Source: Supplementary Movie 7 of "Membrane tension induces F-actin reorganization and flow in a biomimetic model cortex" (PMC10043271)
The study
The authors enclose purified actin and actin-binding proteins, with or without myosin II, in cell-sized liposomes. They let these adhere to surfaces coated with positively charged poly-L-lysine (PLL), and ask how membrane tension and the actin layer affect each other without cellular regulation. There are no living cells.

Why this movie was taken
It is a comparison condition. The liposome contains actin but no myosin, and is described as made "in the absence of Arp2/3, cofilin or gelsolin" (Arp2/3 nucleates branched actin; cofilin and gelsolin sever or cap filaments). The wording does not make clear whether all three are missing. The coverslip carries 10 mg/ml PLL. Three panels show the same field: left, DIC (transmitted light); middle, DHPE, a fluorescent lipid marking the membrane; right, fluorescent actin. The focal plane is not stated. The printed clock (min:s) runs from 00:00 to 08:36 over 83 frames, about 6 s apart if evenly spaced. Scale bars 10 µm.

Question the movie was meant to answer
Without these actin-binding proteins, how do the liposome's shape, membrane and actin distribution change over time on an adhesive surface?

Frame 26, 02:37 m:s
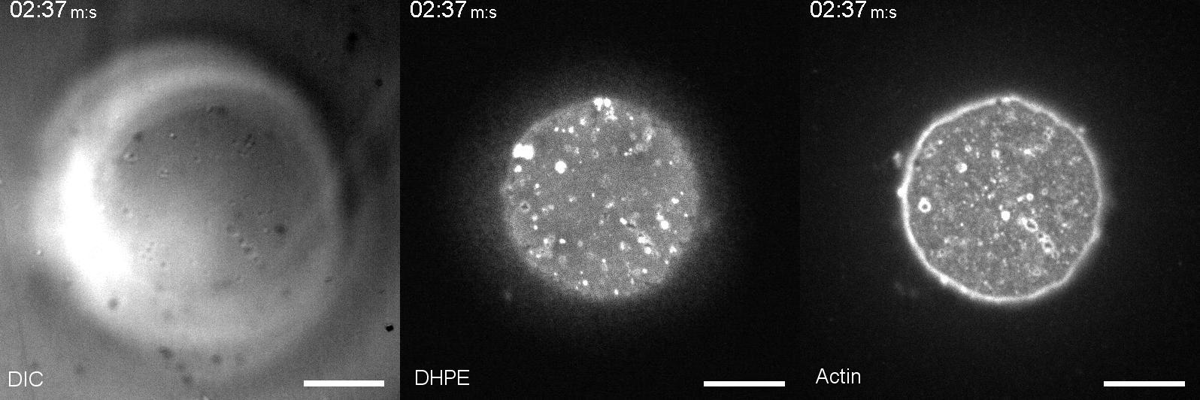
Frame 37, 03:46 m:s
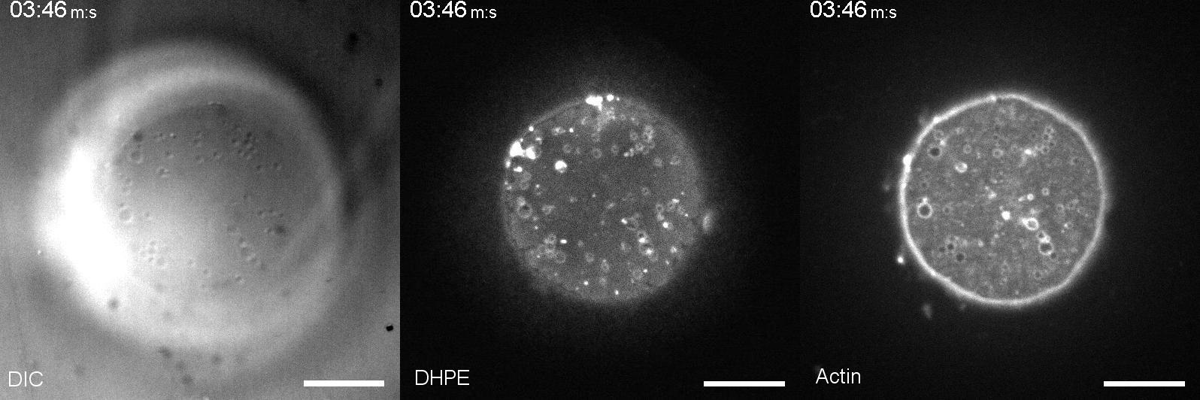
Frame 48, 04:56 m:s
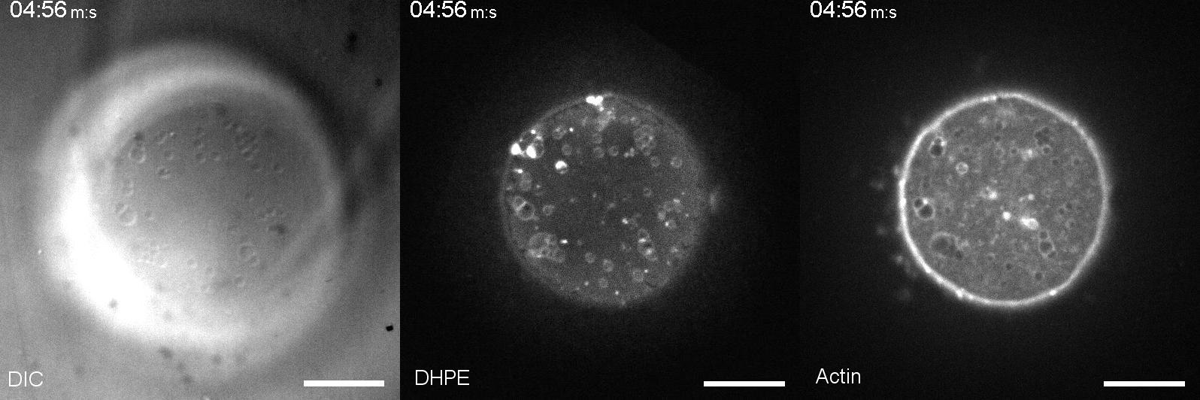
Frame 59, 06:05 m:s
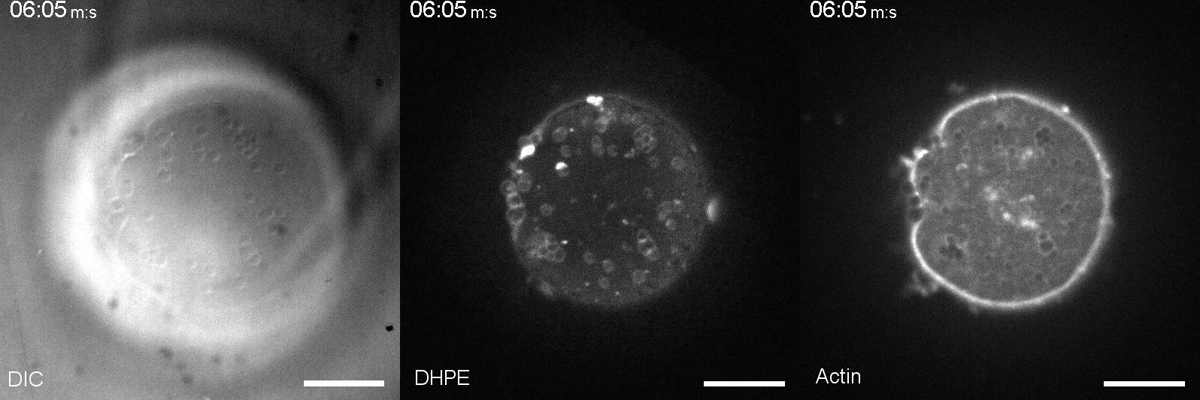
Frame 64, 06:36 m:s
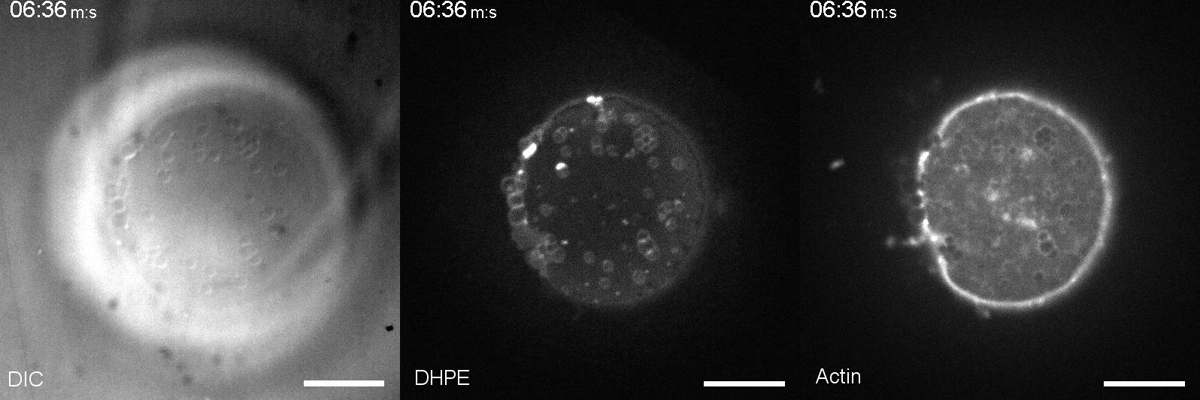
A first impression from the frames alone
Compartments form an annulus around a compartment-free centre, as if the contact records its own spreading history. Frames: from about frame 29 nearly every DHPE ring lies in the outer part of the contact. The centre, roughly the area attached in the first frames, stays free of rings and becomes the dimmest DHPE region. Several bright central puncta of frame 1 fade without leaving rings, whereas puncta laid down later near the moving edge often open into rings. Inference: the early, fast contact seals tightly, while the later advance traps fluid or folds at the margin, so trapping may depend on edge speed, tension or the state of the actin band. Stronger bleaching or looser adhesion could explain the dim centre, but neither accounts simply for the missing rings.

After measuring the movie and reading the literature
Membrane blisters leave a bare central patch
In one liposome stuck to a sticky surface, the small membrane blisters that lasted until rupture lay in a band around a blister-free centre, but the centre did hold at least three compartments early on, and two other liposomes in the paper have blisters in the middle.

What the claim needs and did not get: more than one liposome with an empty centre (0 of 2 other blistered movies), frames of first contact (not filmed), and more blisters where the edge moved slowly (the count went the other way). Liposomes on polylysine-coated glass can lift off locally as small dome-shaped blisters; the paper already describes, counts and times them. The question is whether here they form an annulus that records spreading.

The late pattern is real in this one liposome. Of 36 ring sites seen in actin after rupture and in an earlier membrane or actin average, none lies within 45 pixels of the centre, against about 12 expected from the density outside. About five of those sites look doubtful and several clear rings were missed, but all fall in the same band, with one ring on its inner boundary. The gap appears in membrane, actin and transmitted light, so bleaching did not create it.

The centre was not compartment-free. Three hollow actin compartments are seen there around frames 16-34, and all three are solid by frame 52 by eye; a ring score confirms this clearly for one, marginally for one and not for the third. Small actin puncta were densest in the centre early, while the membrane channel was partly clipped.

The speed idea fails as stated. Rings per 100 square micrometres were 7.4, 16.9, 8.7, 8.1 and 0 on ground first covered at frames 1, 2-4, 5-8, 9-12 and 13-18. Later ground was not searched and lies under the actin rim. The last 10 pixels inside the rim show no clear ring apart from bright clumps. Half of the ring sites lie inside the actin outline of frame 1.

Other liposomes differ. Movies 5 and 6 have 3 of 22 and 4 of 30 detections in the matching central zone, against 5.2 and 7.1 for uniform placement, with large blisters plainly in the middle; these contain myosin and a different polylysine dose. The paper's own still without Arp2/3 has central blisters. Movies 1 and 8 are uninformative.

I favour unequal survival, central compartments collapsing before outer ones, at only about 35%: three compartments cannot fill the gap, and outer collapses were not counted. A short seeding window or chance in one liposome are nearly as likely. The cause is untested. The dim centre is probably bleaching with supply from the edge, since it was the brighter region in frames 6-12. The paper, in what I read, reports the blisters but not their radial layout; that layout, in one movie, is all that is new.

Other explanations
R1, first reader's version (fast early contact seals, slower advance traps): about 10%. Against: density peaks on ground covered in frames 2-4 and is 0 rings in frames 13-18; sites of later rings had no more DHPE contrast at edge arrival than rotated controls (0.33 vs 0.47; 10 rings, 121 controls), though this test is biased by the edge gradient and has no positive control. R2, narrower history: the unfilmed first contact sealed tightly and blisters were seeded only in the first minute of later spreading: about 25%. For: both edges of the band; against: no frames of first contact, half the rings lie inside the frame-1 actin outline, and central compartments are seen. R3, chance or uneven lipid/coating in one liposome: about 25%. For: rings clump, and Movies 5, 6 and Supplementary Fig. 8 have other layouts. R4, bleaching or saturation artefact: about 5%; it may hide early central DHPE rings but not the late gap in actin and DIC.

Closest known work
Nearest paper opened: PMC10043271 (the source). Same: blisters, their growth and loss, collapse to actin clusters. What is left as new: only the radial layout in this one movie. Its refs 14, 41, 42, 48 (blisters; permeation at the contact line on PLL) are the likely prior art and were not opened. Search hits seen by title and opening only: PMC9097520 (giant vesicles on glass and PDMS), PMC2715897 (expanding SNARE adhesion patch model), PMC11236970 and PMC12139798 (actomyosin liposomes). Five searches found no blister-free centre; they match titles and abstracts only.

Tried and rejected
First ring detector missed most rings and its before/after-rupture actin registration failed. Second detector over-called (87-120 hits), so cross-channel coincidences were used; it was limited to r<100 px, so zero counts beyond are void. DHPE-based edge arrival was biased by bleaching; replaced by actin edge, whose half-maximum lies outside the actin rim peak. DIC texture profile failed: early frames without visible rings gave a similar rise. Blister positions in Movies 5 and 6 were wrong in a check and redone with hand-fitted circles. Edge-laying test found no excess and has no positive control. A first lumen test returned nothing; its rerun supports collapse clearly in 1 of 3 and its global peak counts are too noisy to use.

